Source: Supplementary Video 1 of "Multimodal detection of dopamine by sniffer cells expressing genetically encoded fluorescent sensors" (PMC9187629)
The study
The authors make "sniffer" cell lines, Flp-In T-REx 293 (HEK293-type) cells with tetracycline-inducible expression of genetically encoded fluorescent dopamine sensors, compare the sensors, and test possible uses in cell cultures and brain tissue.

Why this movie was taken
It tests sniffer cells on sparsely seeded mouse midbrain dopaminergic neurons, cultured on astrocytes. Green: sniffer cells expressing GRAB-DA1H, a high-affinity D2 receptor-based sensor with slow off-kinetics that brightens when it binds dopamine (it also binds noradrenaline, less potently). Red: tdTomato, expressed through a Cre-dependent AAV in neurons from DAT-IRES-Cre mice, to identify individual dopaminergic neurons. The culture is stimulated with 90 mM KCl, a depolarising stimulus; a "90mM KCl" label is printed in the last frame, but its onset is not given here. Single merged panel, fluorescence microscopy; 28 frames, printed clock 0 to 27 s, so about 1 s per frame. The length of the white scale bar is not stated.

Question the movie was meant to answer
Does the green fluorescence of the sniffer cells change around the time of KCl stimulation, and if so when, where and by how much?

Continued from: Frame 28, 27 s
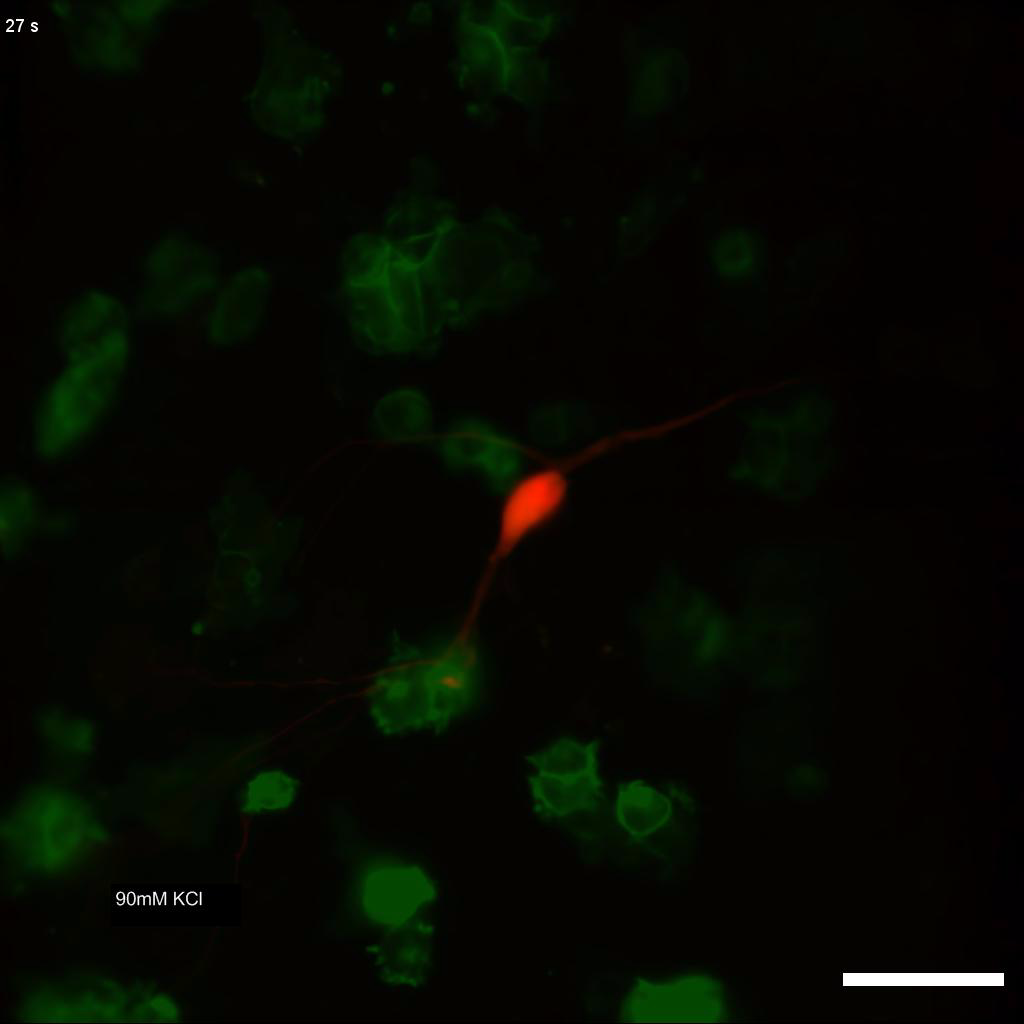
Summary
A lone tdTomato-filled dopaminergic neuron sits among sniffer cells whose membranes carry GRAB-DA1H. Depolarisation should open the neuron's calcium channels and fuse its dopamine-loaded vesicles; dopamine that escapes dilution and DAT uptake would bind the sensor and brighten it. From 0 to 6 s the sniffer cells stay flat apart from a few percent of dimming. They begin to brighten at 7 to 8 s, as the KCl label appears at 8 s, climb together until about 13 s, hold a plateau and decline only slightly by 27 s.

The rise takes seconds, far slower than the sensor's own binding, and outlasts its half-time of about 2.5 s [PMC7672611], so GRAB-DA1H is probably following a sustained increase in dopamine. The large cluster beyond the soma, the round cell one step from the soma and a few dim cells stay flat, which rules out a lamp change or a general focus shift as the cause. The tdTomato-filled soma does not swell.

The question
Yes, the sniffer signal rises with KCl. Most cells start at 7 to 9 s, reach half their rise at about 8 to 10.5 s and plateau by about 11 to 15 s. About three-quarters of the cell regions respond, most by 10 to 45% above baseline, with dim cells past the soma and at the end of the long process reaching about 60 and 80%. The neurite-branch cluster gains about 27%, the small round cell about 28% and the off-side pair about 35 to 45%. Sizes come from displayed brightness, and the brightest cells reach the display ceiling, so their rises are underestimated.

Distant cells respond as well as those by the neuron. Cells on the small round cell's side lead and those beyond the soma follow by one to two seconds, with no relation to distance from the soma. Release from this neuron, from axons not seen or from neurons outside the field all fit; a direct KCl effect on sniffer cells is not excluded. A neuron-free KCl control, a D2 antagonist and added dopamine would settle it.

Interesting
First, neighbouring sniffer cells respond unequally: the cell beside the soma gains about 45% while the next round cell does not change. Sensor level, surface delivery or prior occupancy could explain this. The difference is clear and its cause unknown; a dopamine calibration at the end would show whether the flat cells can respond.

Second, the soma's weak signal in the sensor channel rises by about 70% from 5 s, before most sniffer cells, while tdTomato there stays steady until 15 s. The neuron should carry no sensor. Overlying sniffer membrane, intrinsic fluorescence changing with depolarisation, or channel mixing in the merged video are possible; confidence in a biological cause is low. Separate raw channels and a culture without sniffer cells would test it.

Third, some sniffer cells' spiky edges alter late: between 19 and 27 s the brightest cell loses its upper spine while the small round cell becomes more jagged. These may be filopodia or retraction fibres, perhaps affected by high-potassium swelling, though a small shift at 22 to 27 s contributes. Confidence is low to moderate; a membrane dye and matched-osmolarity controls would help.

